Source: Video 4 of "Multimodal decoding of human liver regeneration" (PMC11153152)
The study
The authors profile human livers with acute failure and use mice given an overdose of acetaminophen (APAP, paracetamol) to study how the liver is injured and repaired. Part of the work images the exposed liver of living, anaesthetised mice by multiphoton microscopy.

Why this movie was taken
It follows hepatocytes in the living liver from 24 h after APAP, earlier than the paper's main imaging window of 36-42 h. The mouse is a Hep;tdTomato reporter: a hepatocyte-specific virus (AAV8.TBG.Cre) switches on tdTomato in the cytoplasm of hepatocytes (red, labelled "Hepatocytes"). Other cell types are not labelled by design. Single panel, one colour. The methods describe fields chosen around central veins and z-stacks of 40-50 µm every 10 min for 6 h; it is not stated that this movie used exactly that timing. The printed clock reads 0:00:00 in both the first and the last frames supplied, so the movie may loop and its duration is unsure. Scale bar 30 µm.

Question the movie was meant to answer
What happens to the labelled hepatocytes over time in this region of the liver, and where in the field?

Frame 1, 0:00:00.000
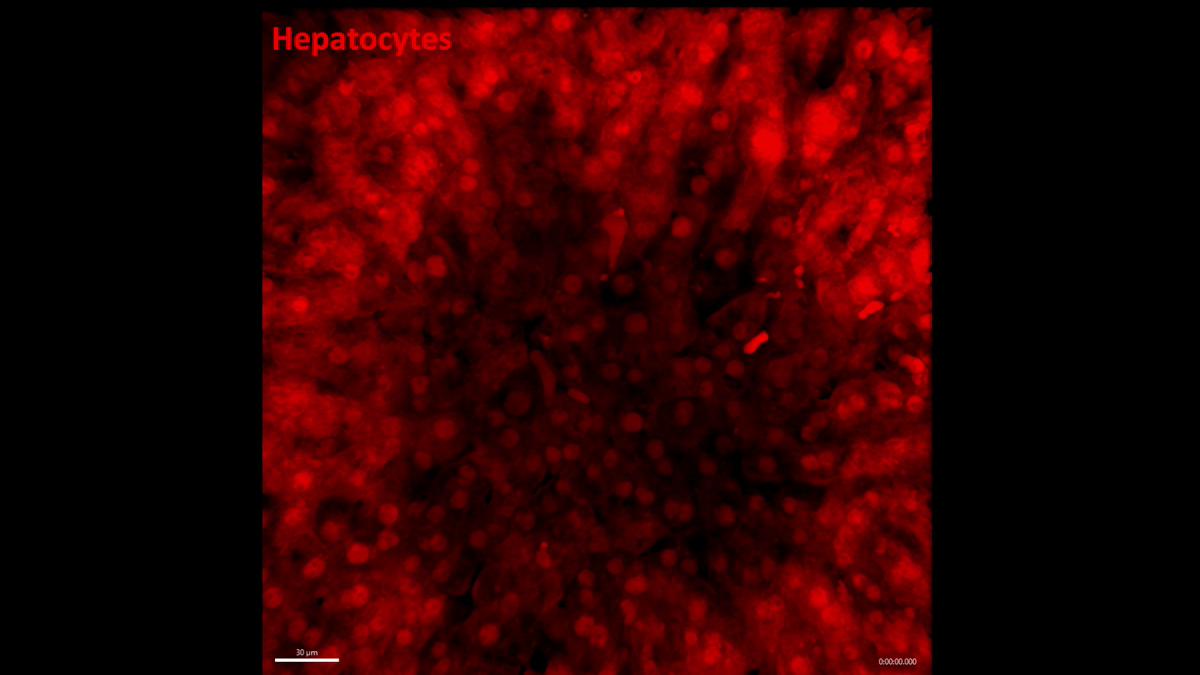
The liver lobule is built of hepatocyte plates separated by blood sinusoids, which carry blood from the portal edge to a central vein. Hepatocytes nearest that vein are rich in CYP2E1 and related enzymes, which turn acetaminophen into the reactive metabolite NAPQI. After an overdose NAPQI exhausts glutathione, binds mitochondrial proteins and kills these cells by necrosis, while hepatocytes farther out mostly survive and can later repair the gap. The movie asks how both populations behave from 24 h.

Injury already appears established. Hepatocytes around the field's edge hold strong cytoplasmic tdTomato, whereas those in a broad central area are dim. Nuclei are normally somewhat brighter than cytoplasm with this reporter, about 1.4 times in border cells here, but in the central cells the ratio is about 2.3. Probably these central cells have leaky membranes and have lost soluble tdTomato from the cytoplasm first; weaker reporter expression or poorer light penetration could contribute to the dimness. The dim area is probably the pericentral necrotic zone, although the vein itself is unmarked. The nuclei are still in place, so dead cells, if that is what they are, have not been cleared.

A tapered body about 30 µm long and a few small, intense rods do not look like normal hepatocytes. They may be shrunken hepatocytes, fragments, or autofluorescent or debris-laden non-hepatocytes; one frame cannot tell. Movement and loss remain to be seen.

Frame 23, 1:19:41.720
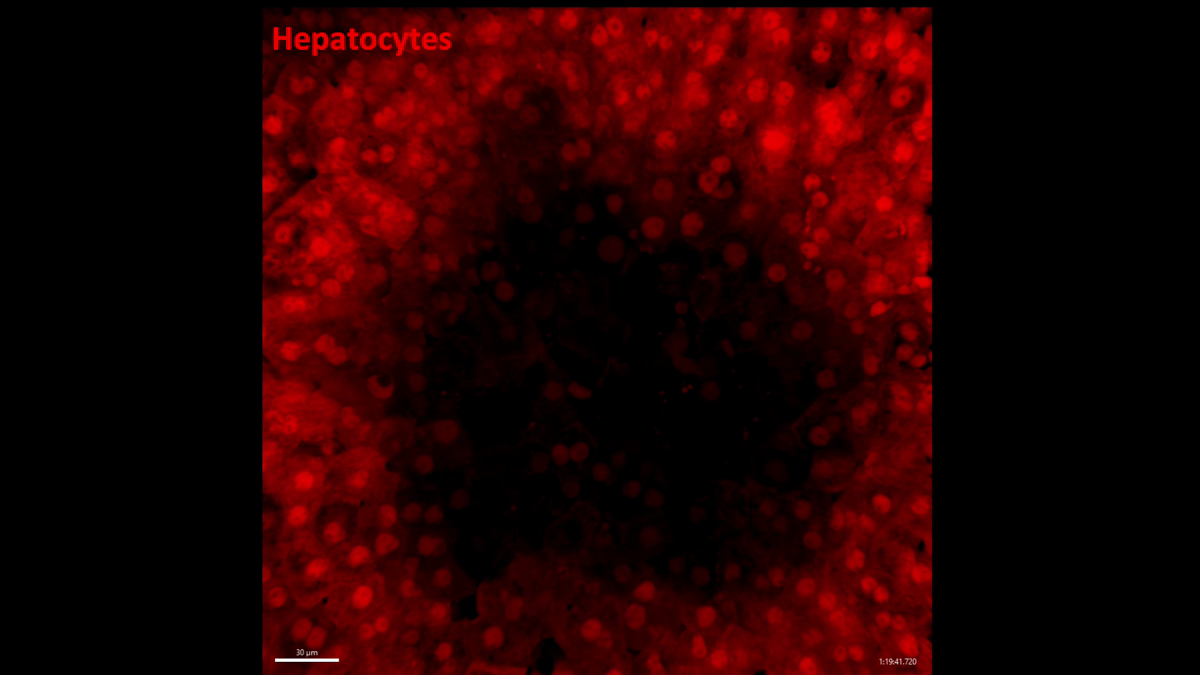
The central hepatocytes are losing what tdTomato they still held, while the surrounding hepatocytes keep theirs. Faint central cytoplasm darkens gradually, with near-black patches by about 40 min that merge into a broad core by 80 min, and dimming reaches into the upper margin. Many central nuclei also fade or leave view, but a neighbouring pair low in the core stays in place and labelled: it keeps about 60% of its starting brightness at 1:19, when the cytoplasm around it has fallen to about a seventh. This supports necrotic cells leaking soluble protein through failed membranes, with nuclei releasing it later. Bleaching alone fits poorly, since the left, right and upper-right borders stay bright. Focal drift contributes, chiefly in the first 20 to 30 min, so lost nuclei cannot be counted as destroyed cells.

The tapered body fades over the first 40 min. The brightest rod is gone by 0:19, while the depth is still changing, so it may simply have left the focal plane. Border hepatocytes do not visibly advance into the core, so this interval shows injury becoming more sharply demarcated, with no sign of closure.

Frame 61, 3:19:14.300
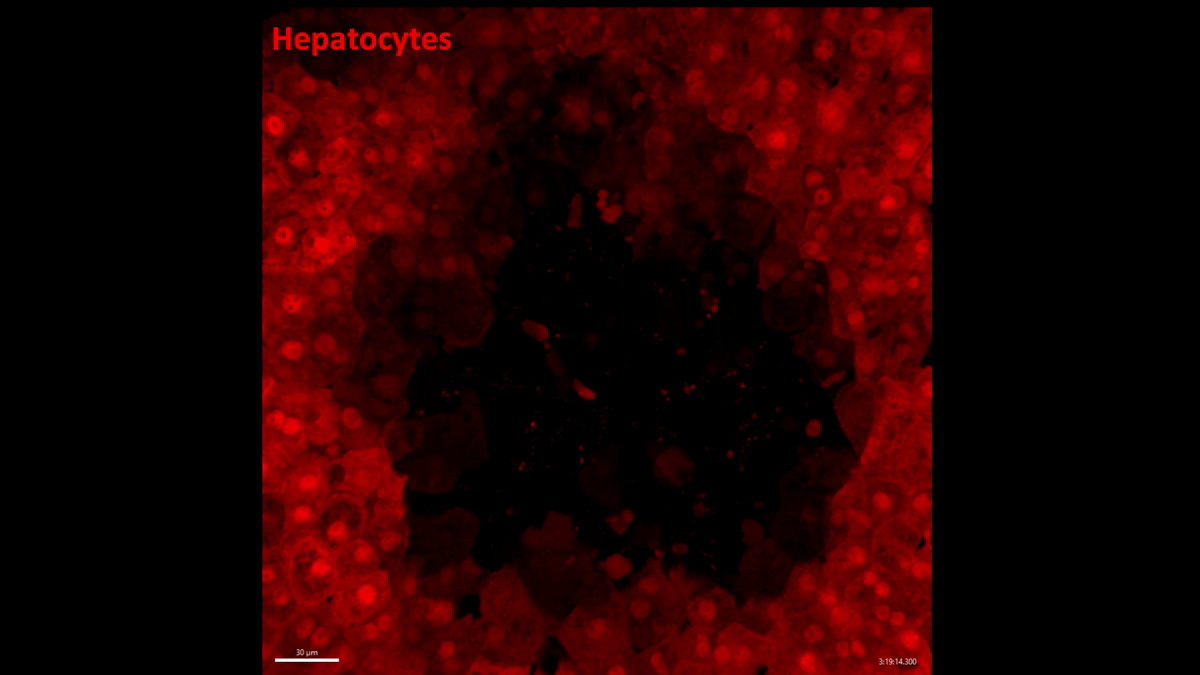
The necrotic core has lost nearly all its recognisable hepatocyte nuclei, leaving scattered tdTomato-positive fragments inside a scalloped rim of cells. The nuclei fade mostly by about 2 h, and the low pair that had outlasted its cytoplasm is gone by 2:39, which fits late nuclear leakage and breakdown. Fluorescent puncta become conspicuous by then and remain at 3:19, along with short rods and a cluster of rounded bodies at the upper margin. These are probably hepatocyte debris, perhaps partly inside unlabelled phagocytes, where tdTomato can resist digestion; autofluorescence is also possible.

The upper border falls to roughly a third of its starting brightness by 2:29, before the focal plane shifts between 2:29 and 2:39, so that spread of injury is not made by the shift. The shift does sharpen faint, bounded rim cells at the left and lower margins, some already visible earlier. They do not advance. Instead single rim cells empty while their neighbours keep their label: one at the left margin between 2:49 and 2:59, another between 3:09 and 3:19. These faint cells are therefore probably failing hepatocytes, and closure is not seen.

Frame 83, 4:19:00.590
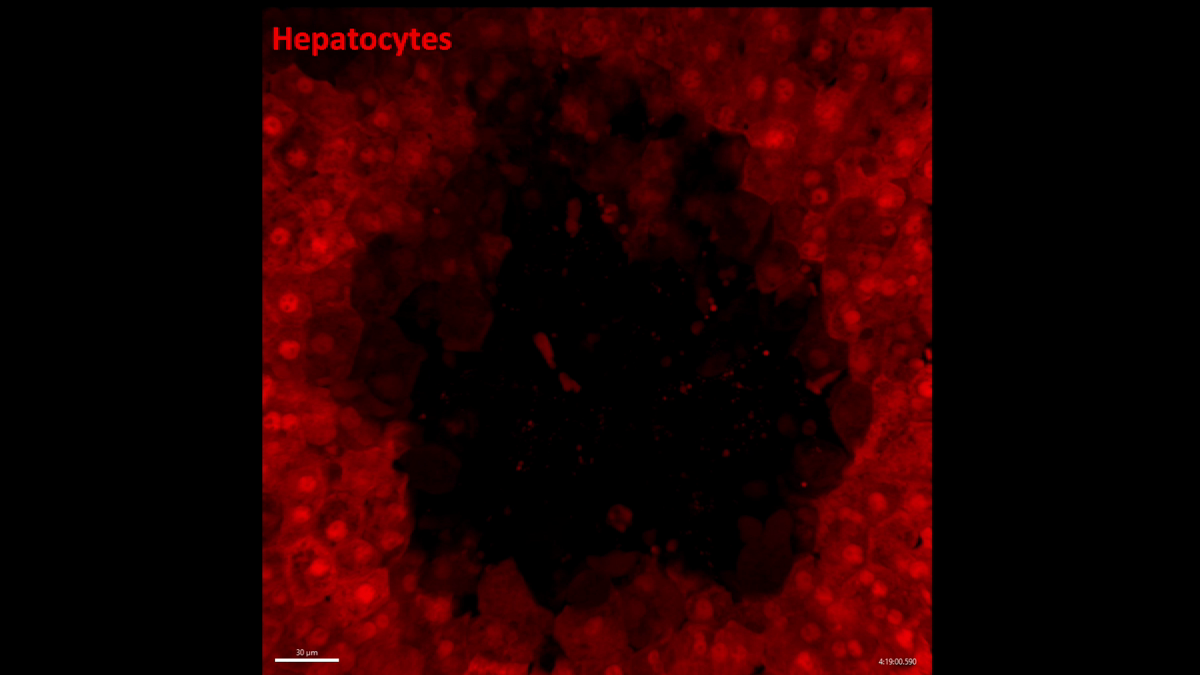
The necrotic area is widening, as single hepatocytes on its inner rim empty of tdTomato one after another while the cells beside them hold theirs. At the left margin, one faint cell empties between 3:39 and 3:59 beside a rounded, hepatocyte-sized cell that stays, and the cell below is largely lost by 4:09. Dark gaps open near the upper border from 3:49. Four more cells, at the upper, left, right and lower margins, go between 4:09 and 4:19. Texture in the surrounding border is unchanged across that step, so a focal shift explains the losses poorly. Some rim cells bulge smooth lobes toward the core, and the lower-margin cell carries such lobes before it empties. Necrotic cells are known to swell and bleb before their membranes rupture (PMC3513597), which fits failing hepatocytes better than survivors or advancing cells.

Two rod-like bodies in the core come closer, from about 36 to 20 µm between centres, and change shape while nearby puncta barely move. Whole-tissue drift cannot explain that. They may be motile phagocytes carrying hepatocyte material; neutrophils and monocyte-derived cells gather in centrilobular necrosis at 24 h (PMC5451509). Debris moved by unlabelled cells is the alternative. No closure is visible.

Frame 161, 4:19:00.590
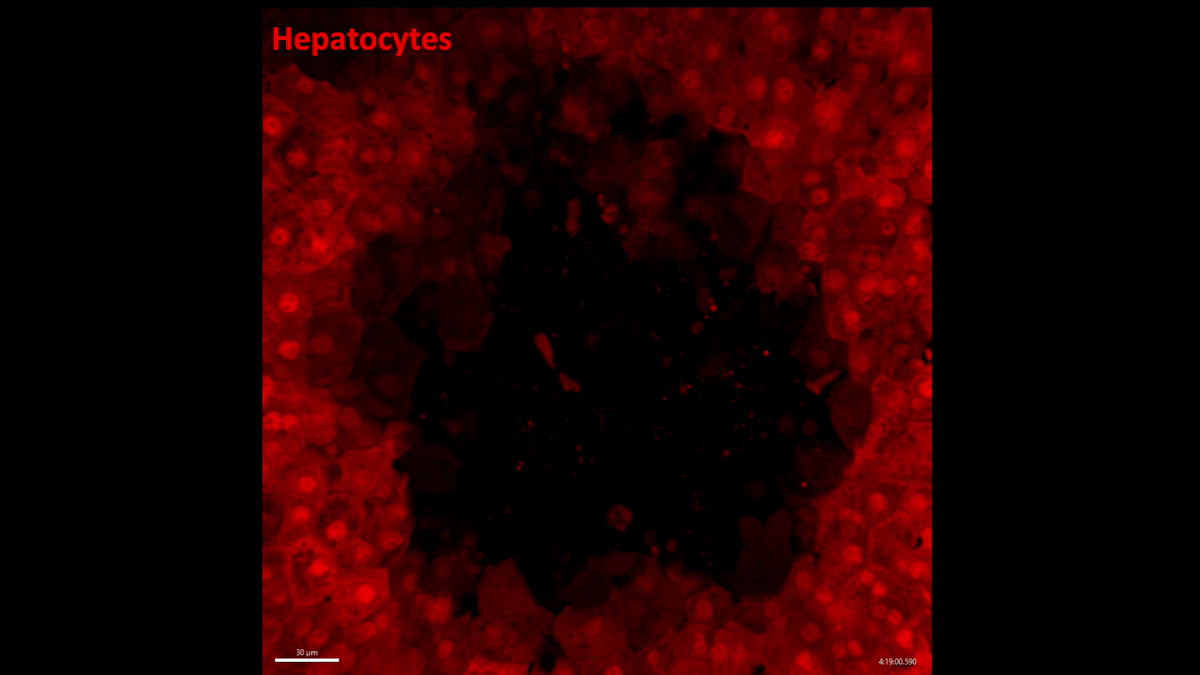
No further time has passed in the liver: the recording has looped, and the clock runs through the same first hours to the same 4:19 state. The replay is not a second round of injury, and nothing here shows dark tissue recovering.

It does refine how the lesion grows. I described loss along the inner rim, but failure is patchier. By 4:19 one polygonal hepatocyte bordering the core still holds faint tdTomato, while the tissue just behind it, labelled at 3:39, has gone dark. Membrane failure therefore probably depends partly on each cell's own state, such as its NAPQI load and mitochondrial damage, although a small focal shift could contribute.

The core rods barely shift between 2:59 and 3:39, then one turns and both move closer by 4:19, so that movement is episodic. Their identity stays open. Within this window hepatocytes are still being lost, with no closure visible.

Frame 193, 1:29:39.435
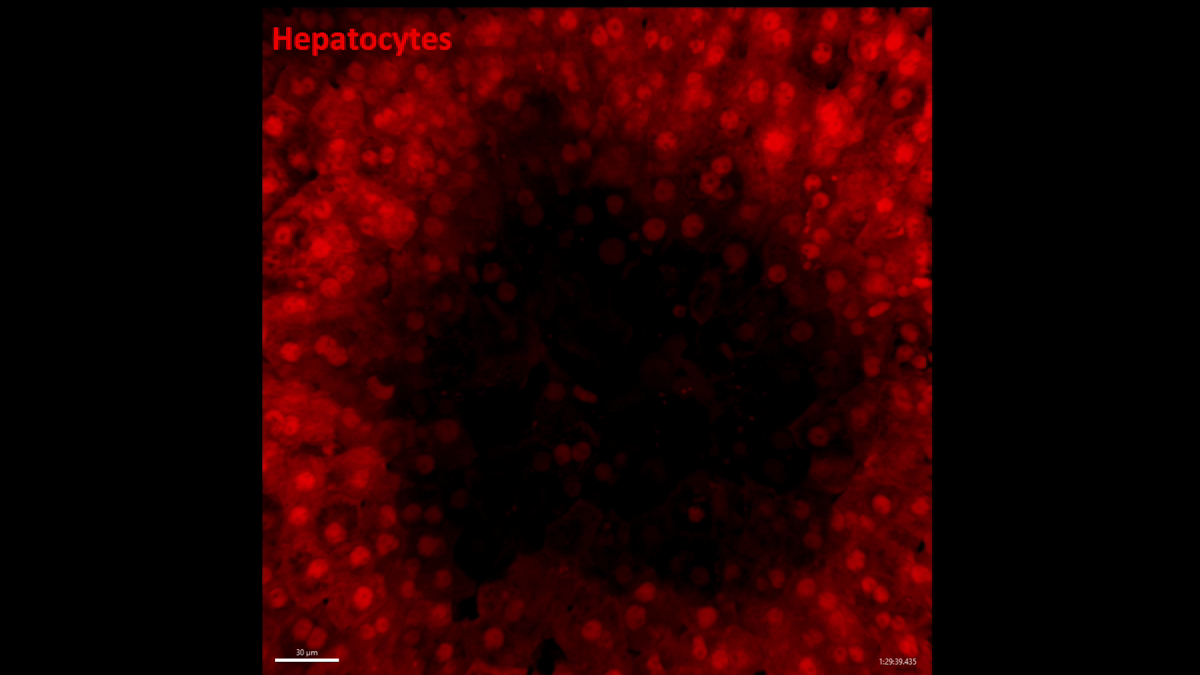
The liver has not regenerated: the recording has started again, so the return of tdTomato in the core reflects the clock resetting from 4:19 to 0:00, not repair. Back at 1:29, injured hepatocytes are losing tdTomato from the cytoplasm before the nucleus. Two neighbouring nuclei at the upper edge of the core show this best. They stay together and labelled from 0:20 to 1:29 while the cytoplasm around them darkens, as does the low nuclear pair. This supports leakage through a failed plasma membrane, with slower release of protein held in the nucleus. Bleaching or drift alone would not readily spare these nuclei, although neither is excluded.

Low in the core, angular cell outlines that could already be traced at 0:39 stand out more clearly by 1:29, mainly because the tissue around them has darkened. A compact bright nucleus also appears there between 1:19 and 1:29 while a neighbouring nucleated cell fades, so a local change of depth probably contributes. Nothing moves in from the border, so these cells are neither recovering nor advancing. The strongly labelled border keeps its tdTomato and no closure is visible.

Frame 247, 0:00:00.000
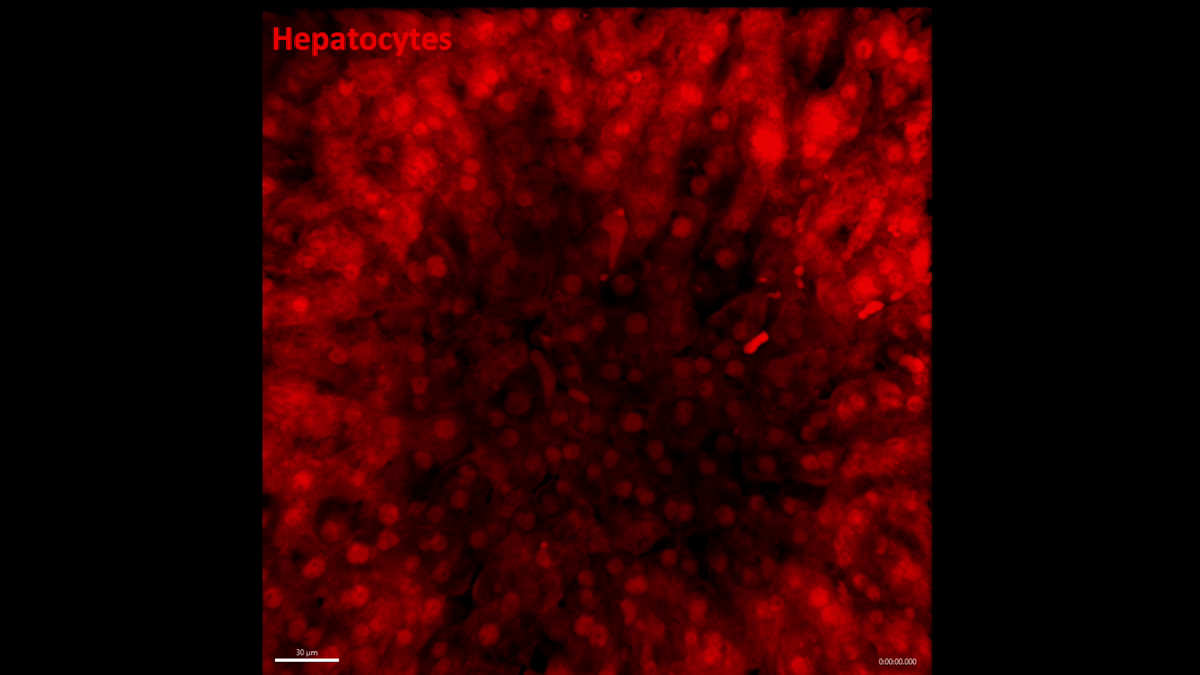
The recording has restarted, so the refilled core at 0:00 is the early lesion again, not recovery. In the replayed 1:29-3:59 stretch, hepatocyte loss is uneven around the necrotic core. Hepatocytes along the upper and upper-left margins gradually lose tdTomato, and a new dark gap opens at the top by 3:59. The strongly labelled cells to the right and lower right keep a sharp boundary that barely moves from about 2:00. The uneven loss could reflect differences in zonation or drug activation, though uneven depth may contribute.

One small rod in the core stays labelled and within a few micrometres from 1:29 to 3:59 while nearby nuclei fade. Bleaching alone therefore explains their loss poorly. A body in nearly the same place at 0:00 is probably the same one. The second rod turns and becomes wedge-shaped only between 3:29 and 3:59. The stable rod may be trapped debris and the other a motile phagocyte, but neither is identified. Rim hepatocytes show no sustained inward advance.

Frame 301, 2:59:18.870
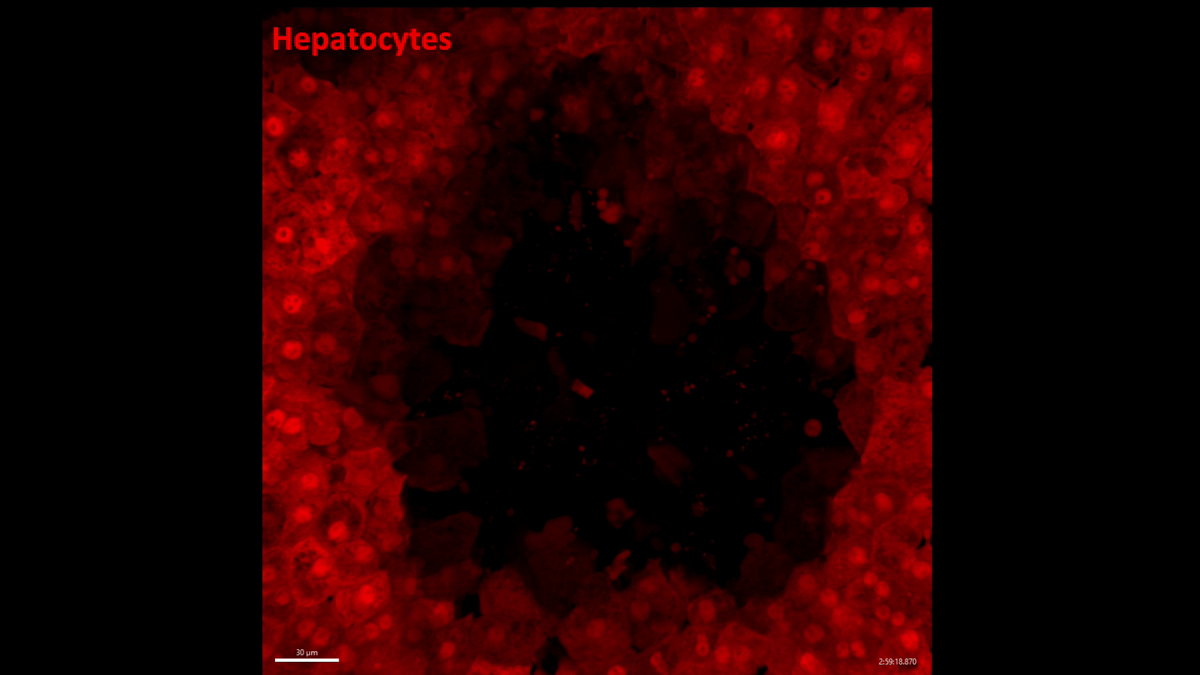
Replayed from 0:00, the liver again loses tdTomato from hepatocytes in the core, so this is no second injury. The low nuclear pair now looks like one binucleate hepatocyte, common in mouse liver. Its nuclei lie side by side inside a common outline that rounds up by 2:29. The nuclei are gone at 2:39, when the focal plane also shifts, but a rounded, grainy ghost of the cell remains to 2:49 and has gone by 2:59. A shared failing membrane would explain the two nuclei fading together.

Labelled fragments become prominent only after most nuclei have faded. At the upper margin, a large rounded body with smaller spheres is visible by 2:29 and keeps its place at 2:59, probably a blebbed or fragmenting hepatocyte. Two hepatocyte-sized bodies without visible nuclei stand out in the upper core from 2:09, too late to be counted as survivors. On the right rim, a nucleus about 9 µm wide lies in a faint cell at 2:39; by 2:49 that cytoplasm is gone and the nucleus is brighter and smaller, perhaps condensing.

Some retained border hepatocytes contain dark cytoplasmic holes at 2:59. These may be lipid droplets or stress vacuoles that exclude tdTomato, newly resolved as the plane shifts. No closure is visible.

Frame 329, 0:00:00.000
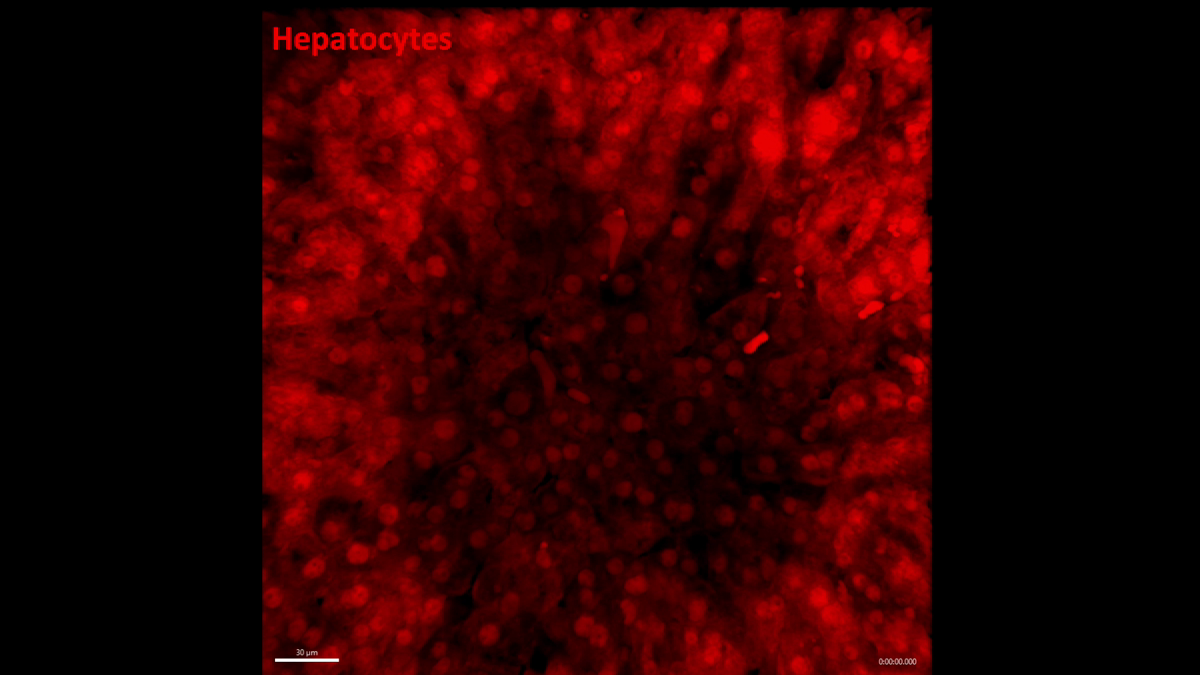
The liver's necrotic area is still losing hepatocytes late in the replay, and the refilled core at 0:00 is the recording restarting, not repair. On the right rim, the bare nucleus-like body stays bright to 3:19, then dims to under half that brightness and shrinks slightly, from about 7.4 to 6.6 µm, by 4:19, when it is still visible. It has probably outlasted its leaking cytoplasm, as earlier nuclei did, and may be condensing as it releases its label. The dark gap at the upper margin opens more abruptly, between 3:39 and 3:59, while some neighbours keep their tdTomato. That fits cell-by-cell membrane failure, since the nearby border is unchanged.

The wedge-shaped body in the core shortens slightly by 3:39, turns by 3:49 and elongates by 4:19, so its shape starts changing before the turn. An elongated body beside the rounded cluster at the upper margin stays put meanwhile, which argues against tissue drift and favours a motile cell, probably a phagocyte, or debris being moved. Border hepatocytes still show no inward advance.

